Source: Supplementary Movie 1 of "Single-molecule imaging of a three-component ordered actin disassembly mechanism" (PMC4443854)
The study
The authors use TIRF microscopy of purified proteins, with no cells present, to ask how three mammalian actin-binding proteins, Cofilin-1 (Cof1), Coronin-1B (Cor1B) and AIP1, act alone and together on actin filaments.

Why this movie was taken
It tests all three proteins together at low micromolar Cof1, with Cor1B and AIP1 tenfold lower, approximating the ratio in cells. Rabbit muscle actin (10% labelled with Oregon Green, 0.5% biotinylated) was first polymerised to filaments about 10-15 µm long, tethered to a coated coverslip through streptavidin. The solution was then replaced with buffer containing 2 µM Cof1, 0.2 µM Cor1B and 0.2 µM AIP1. Only actin is fluorescent, so the three added proteins are not visible. The caption calls the filaments green; in this file they appear white on black. Single panel. The printed clock runs from 00:00 to 00:16, read as minutes:seconds; the exact moment of flow-in is not marked. Scale bar 10 µm.

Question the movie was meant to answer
What happens, if anything, to the number, length and brightness of preassembled actin filaments once the three-protein mixture is added, and how soon?

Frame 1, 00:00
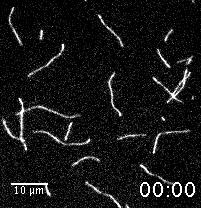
These actin filaments are double-stranded helical polymers, about 370 subunits per micrometre, held to the glass by sparse biotinylated subunits. With no cell and no regulated assembly, their fate depends on their own stability and on the added proteins, which are unlabelled and must be inferred from what happens to the actin. In other work, cofilin binds cooperatively, preferring aged ADP-actin. It changes the filament's twist and favours breaks where decorated segments meet bare ones, whereas dense decoration can be relatively stable. AIP1 promotes severing of cofilin-bound filaments, and coronin can influence cofilin loading. The experiment asks whether the three together, at a roughly cellular ratio, dismantle filaments faster than cofilin would be expected to alone.

At 00:00 the population is largely intact: many filaments run unbroken for roughly 8-18 µm, with a few pieces of 2-5 µm that may be short filaments or earlier breaks. Their gentle curves fit a semiflexible polymer pinned at intervals, and bright crossings are simply overlaps. Some ends look dim, probably because untethered tips fluctuate out of the evanescent field. Nothing here shows whether the proteins have already bound. Severing should appear as internal gaps and more, shorter pieces; depolymerisation alone should shorten filaments from their ends.

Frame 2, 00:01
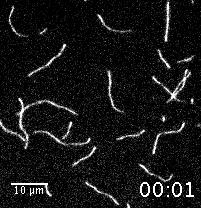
The filaments are still intact one second later: their free segments bend and swing about fixed tethers, but I see no clear internal break or sustained loss of length. Several free ends sweep by a few micrometres while the rest of the filament stays in place, and many swing roughly the same way. That suggests fluid flow, perhaps from the solution exchange, acting on top of thermal bending. In other work cofilin makes filaments more flexible, but this single interval cannot separate that effect from flow or Brownian motion.

One apparent 3-4 µm piece now shows as a filament of about 10-11 µm, so my earlier reading of it as a short filament or break was probably wrong. Polymerisation could not plausibly add some 2,500 subunits in a second, so an untethered stretch most likely settled into the evanescent field. If the proteins have arrived, binding has not yet produced visible severing.

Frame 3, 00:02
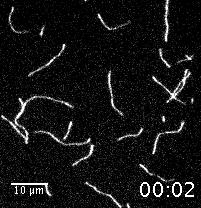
The filaments are still whole at two seconds, and the one place that looks broken is probably a flicker. On the long filament just above the clock, a stretch of about 1 µm partway along is dark now, but it was already faint at 00:00 and weakly bridged at 00:01. Actin on both sides stays in line and neither half moves off, so this stretch more likely bobs in and out of the evanescent field between two tethers than marks a cut. A real break would have to stay dark or widen as the halves drift apart.

Elsewhere the actin bends rather than shortens. Several free arms have swung 2-3 µm, some now turning sharply where they meet a held segment, which probably marks a tether. The arms no longer move in one common direction, so thermal motion probably contributes alongside any flow. Cofilin may be softening the filaments, but these shapes cannot establish that. At left, the thicker, brighter stretch is probably two filaments lying side by side, not bundling or growth. There is no widespread loss of polymer yet.

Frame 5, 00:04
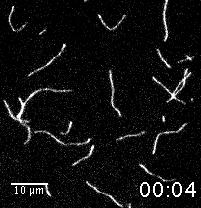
The actin filaments still hold together at four seconds. The faint 1 µm stretch of the filament above the clock filled in at 00:03 and is dark again now. Severed ends would be very unlikely to realign and rejoin, and the two sides are still in line, so this is a held filament bobbing at the edge of the evanescent field rather than a cut.

Free arms keep pivoting about their tethers, the long arched one at left by about 4 µm at its tip, with no clear loss of length. Beside it, a neighbouring filament has swung across, and its end now projects past the crossing, so this is contact rather than branching. A short filament near the centre-left now hooks sharply at its lower end. Cofilin softening could allow such bends, but a tether with thermal motion or flow could also produce them.

One tiny fragment at the right edge has shrunk to a dot; tilting or actin loss could explain it. If the proteins have arrived, they may still be loading, with too few weakened sites for visible breaks.

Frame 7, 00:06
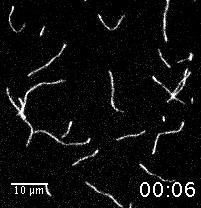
The actin filaments remain whole at six seconds: I can follow essentially every one from 00:04 without a new lasting gap or clear shortening, and none dims steadily. Any severing therefore still lies ahead.

The movement is reversible bending. The central filament bows into a C and then partly recovers, while the hooked short filament near centre-left straightens. That recovery argues against a permanent kink and fits a free end moving about a tether, although softening by cofilin is not excluded. The dot at the right edge is a short rod again, so the shrinkage I noted at 00:04 was probably tilting out of the evanescent field, not actin loss.

At left, one filament's lower arm has swung against the end of its neighbour, making a Y that is probably contact rather than branching or annealing.

If the mixture has arrived, cofilin may be binding while too few sites are weakened enough to break; late arrival would look the same.

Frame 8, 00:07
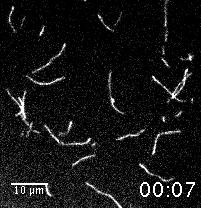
Severing has begun, at several places within one second. The arched filament at left has split near its bend: its distal arm, about 10 µm long, now lies apart with its curve reversed, leaving a stub at the crossing. Below the crossing, the actin that joined it to the S-shaped filament has broken into a few pieces of about 1-2 µm, and the S-shaped filament has lost that end. The U- and V-shaped filaments near the top have opened at their bends, and the angled filament at lower right has lost its upturned end beside a loose fragment. These displaced pieces fit severing better than segments lifting out of the evanescent field or end-only depolymerisation.

The near-synchronous breaks suggest the mixture has arrived and cofilin has reached a breakable pattern, probably with AIP1 promoting the cuts. The background brightens too, mostly along one edge of the field, as an incoming solution or stray light might do. Several breaks fall at bends, where mechanical strain or a tether could help; in other work cofilin severs bent actin more efficiently (PMC10111394). The filament at upper right drops to about 60% of its brightness and turns patchy while other held filaments do not dim, so this is local: actin loss, cofilin altering the dye, or lifting from the surface. Many other filaments are still whole.

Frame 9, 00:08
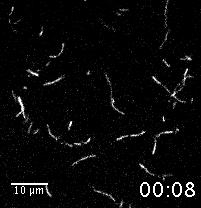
Severing has spread from scattered breaks to much of the population within one second, and the filaments are now losing polymer as well as dividing. The filament at upper left has gone from about 12 µm to a curled piece of roughly 5 µm and a small remnant, while its neighbour below has split into two displaced pieces. The long curved filament at lower centre-left is now a row of short segments along its old path, probably held by separate tethers. Little polymer remains of the V-shaped filament near the top.

Missing stretches could have been cut into pieces too short or loosely held to stay in the evanescent field, or have depolymerised. Many survivors are thin and patchy. The background has dropped, so some overall dimming may be imaging, but bright and faint segments within one filament suggest local actin loss, though cofilin altering dye brightness is possible.

Multiple cuts per filament fit many cofilin-weakened sites, probably cut with AIP1's help.

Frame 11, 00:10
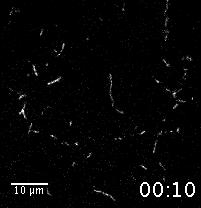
The population is collapsing into fragments: about three seconds after the first clear breaks, most surviving pieces are under 3 µm and about half are near 1 µm. The number of visible pieces has risen from about 36 at 00:08 to about 46, while their summed length has halved. The roughly 8 µm filament right of centre was cut into a broken row by 00:09, and by 00:10 only dots and one short piece remain along its path. The filament above the clock went the same way, leaving one piece in place and one displaced.

Much polymer is missing, too. The straight piece at left fell from about 6 to 4 µm, mostly in the last second. Simple end depolymerisation would have to shed some 700 subunits per second, so cuts near the ends, or partial lifting from the surface, are likelier. Small untethered pieces probably diffuse away, while tethered remnants stay in line.

Breakdown is uneven: the central filament keeps most of its roughly 11 µm, though faint and nearly parted at its bend, and the one at lower centre persists. Cofilin loading probably varies between filaments, with AIP1 promoting cuts; coronin's contribution cannot be separated here.

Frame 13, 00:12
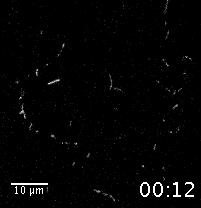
The three-protein mixture is still dismantling the actin, now reaching filaments that had resisted and wearing down the remnants. The central filament, about 11 µm long at 00:10, parts within the next second; by 00:12 an upper piece of about 4 µm remains, with a thin arm at its lower end and only specks near the old bend. The arm is probably a cut fragment that swung across, not a branch, since nothing here nucleates one.

Smaller pieces shrink where they lie: a rod at lower right goes from about 4 to 2.5 µm in one second, then to about 1.6 µm, and its neighbour becomes a persistent dot. That first loss is some 500 subunits in a second, too fast for ordinary end depolymerisation, so further cuts releasing short fragments are likelier, though tilting could contribute. Other work reports bursting, in which this protein trio makes long stretches vanish from filament ends (PMC10638096), but single frames a second apart cannot tell that from cutting. The straight left piece stays bright at about 3.5 µm, arguing against uniform bleaching or defocus as the main cause. The lower-centre filament also persists, but thinner and beaded. These survivors may have a less breakable cofilin pattern or more tethers.

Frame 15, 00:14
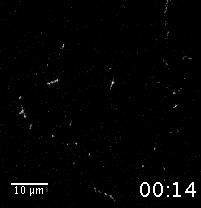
The actin is now being cleared as well as cut: rods shrink to dots and some dots vanish, so the number of visible pieces falls from about 30 at 00:12 to about 18. The lower-right rod, about 1.5-2 µm long, is only a dot by 00:13, while its neighbour persists. With 0.5% biotin, filaments carry about two biotins per micrometre, so pieces under roughly 0.5 µm will often have no tether and probably diffuse away. In other work cofilin with AIP1 cuts actin down to fragments of only about 50 nm (PMC10638096), far below that spacing. Persistent dots are probably tethered remnants, near or below the resolution limit.

The central piece loses its thin arm within a second, supporting my reading of a loose fragment, and keeps about 2-3 µm.

The resistant pieces differ. The lower-centre filament, already beaded, now appears interrupted, as internal cuts or subunit loss by cofilin with AIP1 would leave it. The straight left piece stays near 3.4 µm and is only slightly dimmer and less even, too small a change to count as damage, so its actin seems to be holding.

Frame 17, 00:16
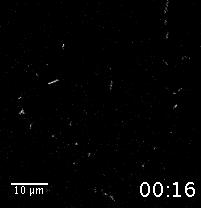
Actin clearance continues but has slowed: the summed length of visible pieces falls by about a quarter in these two seconds, whereas it had halved every two seconds since 00:08. Having less polymer to cut cannot by itself explain a smaller fraction lost, so the remnants are probably the better-tethered or less breakable ones. The lower-centre filament loses most of its left half, leaving about 3 µm and faint specks. The left cluster loses its lower arm within a second, and a dot on the old path of the S-shaped filament fades out, as expected if severed pieces below tether spacing diffuse away. The central piece keeps most of its length but dims sharply, which could reflect subunit loss or partial lifting from the surface.

The straight left piece, still about 3.1 µm, is smooth and bright. Its survival argues against uniform bleaching and suggests a locally stable cofilin pattern or firmer tethering.

Overall, filaments stayed intact for about six seconds; then about half of the visible polymer length was gone by 00:09, four fifths by 00:12 and over nine tenths by now. Piece number rose with severing, from about 18 to a peak near 46 at 00:09-00:10, and fell with clearance to about 13. Cofilin with AIP1 probably drives the cuts, but without single-protein controls this movie cannot show synergy or coronin's role.

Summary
Filaments held to the glass by sparse biotin tethers were first cut, then cleared, with no cell present. Until 00:06, filaments mostly about 8-18 µm long stayed whole while their free arms swung about the tethers; apparent gaps opened and closed with both sides in line, so they were probably segments bobbing out of the evanescent field. By 00:07 several filaments had parted internally, some of them at bends, and severing reached much of the population by 00:08. At 00:10 most pieces were under 3 µm and about half near 1 µm. From 00:12 to 00:16, rods became dots and some dots vanished, leaving sparse remnants that were lost more slowly.

In other work, cofilin twists and weakens filaments, breaks favour boundaries between decorated and bare segments (PMC7961102), and AIP1 promotes cutting, even of heavily decorated filaments, into fragments of about 50 nm (PMC10638096). That probably explains the many cuts per filament; coronin is reported to recruit cofilin, but its role is not visible here. Fragments below tether spacing probably diffuse away, so clearance need not mean complete conversion to monomer. The sequence suggests a loading phase, or a wait for the mixture to arrive, followed by rapid severing.

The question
The movie clearly shows rapid severing and loss of surface-held polymer. Pieces rise from about 18 at 00:06 to about 46 at 00:09-00:10, then fall to about 13 at 00:16. Their summed length falls from about 200 µm at 00:06 to about 110 at 00:09, 40 at 00:12 and 15 at 00:16. Timing is answered partly: severing becomes visible between 00:06 and 00:07, and half the visible polymer length is gone by about 00:09, but unmarked flow-in prevents measuring the delay from addition. A background rise at 00:07, strongest along one edge, might be solution arriving. Brightness is also only partly answered: filaments become fainter and patchier, but unevenly, and the background changes too. The movie cannot separate depolymerisation from fragment escape, or assign roles. In a companion movie at 150 nM Cof1, filaments with Cof1 alone or Cof1 plus Cor1B largely remain after nearly six minutes, whereas those with Cof1 plus AIP1, or all three, are cleared. That supports AIP1 as necessary for clearance at that lower dose, but not directly here.

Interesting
1. Some early cuts fall at bends seen earlier: the hooked upper-left, V-shaped top and lower-right filaments bend at 00:04 and have parted near there by 00:07. Strain or tethers may focus severing; other work finds that cofilin severs bent actin more efficiently (PMC10111394). I am moderately sure of the location but not the cause, since another sharp bend survived at 00:07. Test by mapping cuts against curvature and labelled tethers while varying biotin density and flow.

2. One straight piece about 3 µm long at left stays equally bright from 00:12 to 00:16 while others fade, and is still about 2.6 µm long when the file ends at 00:19. It may carry little cofilin, be stably saturated, or adhere along its length. I am confident it persists, less so why. Test with labelled cofilin and AIP1 and different surface passivation.

3. The upper-right filament falls to about 60% of its brightness between 00:06 and 00:07, when other held filaments do not dim, and faint patches remain along its path at 00:16 and beyond. This could mean uneven subunit loss, uneven cofilin loading altering dye brightness, or partial lifting. I am confident the dimming is local, but not of its cause. Test with two-colour actin and cofilin, a second actin dye and fixed exposure.

